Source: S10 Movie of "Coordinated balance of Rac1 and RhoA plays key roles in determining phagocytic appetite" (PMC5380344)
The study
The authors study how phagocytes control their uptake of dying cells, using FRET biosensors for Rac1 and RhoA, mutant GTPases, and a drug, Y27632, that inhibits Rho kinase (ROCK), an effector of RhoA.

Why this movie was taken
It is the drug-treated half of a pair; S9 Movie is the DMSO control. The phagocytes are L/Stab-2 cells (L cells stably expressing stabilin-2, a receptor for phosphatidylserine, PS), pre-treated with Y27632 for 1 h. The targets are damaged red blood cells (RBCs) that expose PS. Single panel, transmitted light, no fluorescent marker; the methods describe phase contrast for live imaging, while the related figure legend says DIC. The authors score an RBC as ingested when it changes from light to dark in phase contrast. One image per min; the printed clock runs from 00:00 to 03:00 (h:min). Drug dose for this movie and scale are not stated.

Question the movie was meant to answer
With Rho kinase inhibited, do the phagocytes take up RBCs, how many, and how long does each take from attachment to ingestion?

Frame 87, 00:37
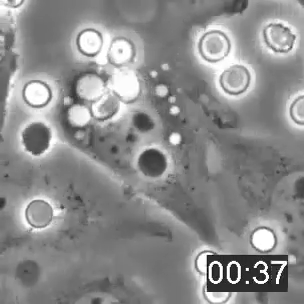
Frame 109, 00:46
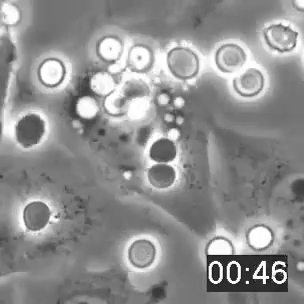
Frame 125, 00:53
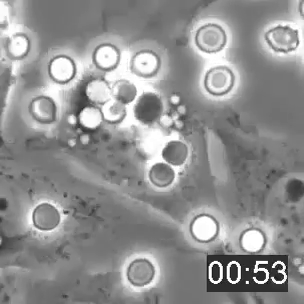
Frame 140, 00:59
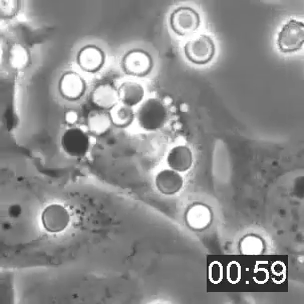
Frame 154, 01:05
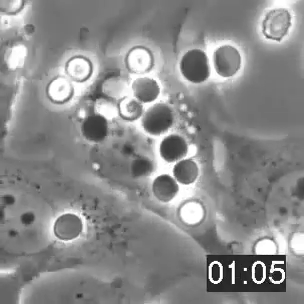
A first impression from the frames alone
An ingested RBC goes dark, then light and wrinkled, then dark again, as if its phagosome refilled with fluid and drained. Seen: this RBC is dark at 00:11-00:26 and pales first on the edge touching a new bright vacuole (00:31). It becomes a wrinkled light body by 00:36-00:37, then a ring with an inner dark disc (00:52-01:07), half dark at 01:17-01:18, and dark by 01:22-01:27. Known: phase contrast depends on the refractive step between an object and its surroundings, and phagosomes can fuse with macropinosomes. Inference: a vacuole may have passed fluid into the phagosome, which later resorbed it. Temporary reopening to the medium is a bolder alternative. A full dark-light-dark cycle of about 50 min is hard to explain by haemoglobin loss, and it means the light-to-dark score reports tight wrapping or low surrounding fluid rather than ingestion alone. Overlap with the vacuoles remains possible.

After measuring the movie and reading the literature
Swallowed red cell turns pale, then dark again
In one clearly followed case, a red blood cell that had turned dark after apparently being swallowed became light for about 50 minutes and then dark again, so the light-to-dark change used to score swallowing can reverse, although why is untested.

The cause of this event cannot be decided from these movies: that needs a dextran pulse, a membrane marker and z-stacks, and none exists. What can be tested is whether the event happened.

It did, once clearly, among about 12 red blood cells (RBCs) in the drug-treated cell. In this assay an RBC counts as swallowed when it turns dark in phase contrast, taken as closure of the phagocytic cup. I followed one dark RBC through every distinct image. Its grey value is 80-95 until 0:28, rises from 0:29, is 178 by 0:37 and 189-220 from 0:42 to 1:03, and is back to 84-95 by 1:19-1:27. A nearby ingested RBC stays at 52-63 while the target pales, and two neighbours stay below 80 while it recovers, so lamp, display and global focus are excluded.

Paling starts on the edge facing a new bright body. The RBC is bent and wrinkled, then becomes a bright ring with a grey spot, closer to RBCs outside the cell (profile r 0.76-0.91) than to a vacuole (0.61-0.75), on a small reference set.

Refilling by fluid is possible, since macropinosomes fuse with phagosomes in amoebae and shrink in macrophages. But the outline did not grow, the bright bodies stayed separate and no opening was seen. I favour deformation or a change of height, at about 45%, as inference. Evidence against a simple version: a neighbour touching bright vacuoles stayed dark.

In the DMSO control, one RBC of about 11 goes from 108-120 to 168-180 in its uncovered crescent at 1:26-1:32, is hidden for about 26 min, reappears grey and is about 100 by 2:24. Its identity while hidden is inferred, so this only suggests that ROCK inhibition is not needed. Two other RBCs in the drug movie pale and re-darken with overlap; one is fully explained by it. A further RBC lightened partly after contact without cycling within the tracked period. The other two movies are too short.

The paper does not report the reversal; Fig 4A's 1 h panel includes the pale RBC unremarked, and Fig 3A stops five minutes after darkening. Ten searches of open titles and abstracts found no such report.

What follows is modest: darkness reversed in one well-followed RBC, so one snapshot could miss it and its re-darkening could be counted twice. How often this happens, and why, is unknown.

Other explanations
1. Fluid entering a closed phagosome from a vacuole, later resorbed (first reader's idea), about 25%. For: paling starts facing a bright body and a bright crescent forms inside the dark outline; such fusion and shrinkage are known elsewhere. Against: bright neighbours persist separately, no fusion is seen, outline does not enlarge. A fluid layer above or below is not excluded.
2. Reopening to the medium, or joining a still-open neighbouring cup, about 12%. For: the ring resembles external RBCs; a lower RBC pales partly outside the overlap at f173-f181 while another RBC is taken up. Against: no opening seen, RBC never leaves; no marker.
3. Overlap by a bright body, about 15%. For: another RBC vanishes under a bright one at f58-f104; most of the S9 pale phase is covered; halos saturate near the cluster. Against: the target keeps its own dark outline and wrinkled core with no ringed body over most of it.
4. Identity swap, codec, drift or global focus, about 3%. Against: minute-by-minute tracking; largest step f176-f178 about 9 px, under one diameter; steady neighbours.
5. Haemoglobin loss/digestion: very unlikely, as darkness returns.

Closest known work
Nearest for the assay: PMC5380344 (source, opened in passages): same cells, targets and light-to-dark score; no reversal reported. What is left as new is one RBC whose score reversed.
Nearest for the proposed mechanism: PMC13143211 (passages read): in Dictyostelium, early macropinosomes fuse with phagosomes and deliver dextran between particle and membrane. Differs: amoebae, yeast/bacteria, minutes after uptake, no phase-contrast cycle in what I read.
PMC9203271 (passages read): macrophage macropinosomes shrink to about 20% volume between 5 and 15 min by ion and water efflux. Differs: no RBC, much faster.
PMC13163024 (passages read): damaged RBC uptake by SK-HEP1 cells imaged every 2 min; no such cycle in what I read.
PMC9630563: not opened, abstract opening only.
All ten searches used gave no report of reversible darkness of an ingested RBC; they see only titles and abstracts of open papers.

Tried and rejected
First trace used a wrong display scale and missed the RBC; redone with overlays. Hypothesis that the pale RBC is simply a vacuole: profile fits external RBCs better. Enlarged compartment: none found. Contact with a bright body as a sufficient cause: rejected, a neighbour touching vacuoles stays dark. Drug specificity: not supported, but the control case is partly hidden. RBC hidden at f58-f104: not counted as support, overlap explains it. S7, S8: too short.

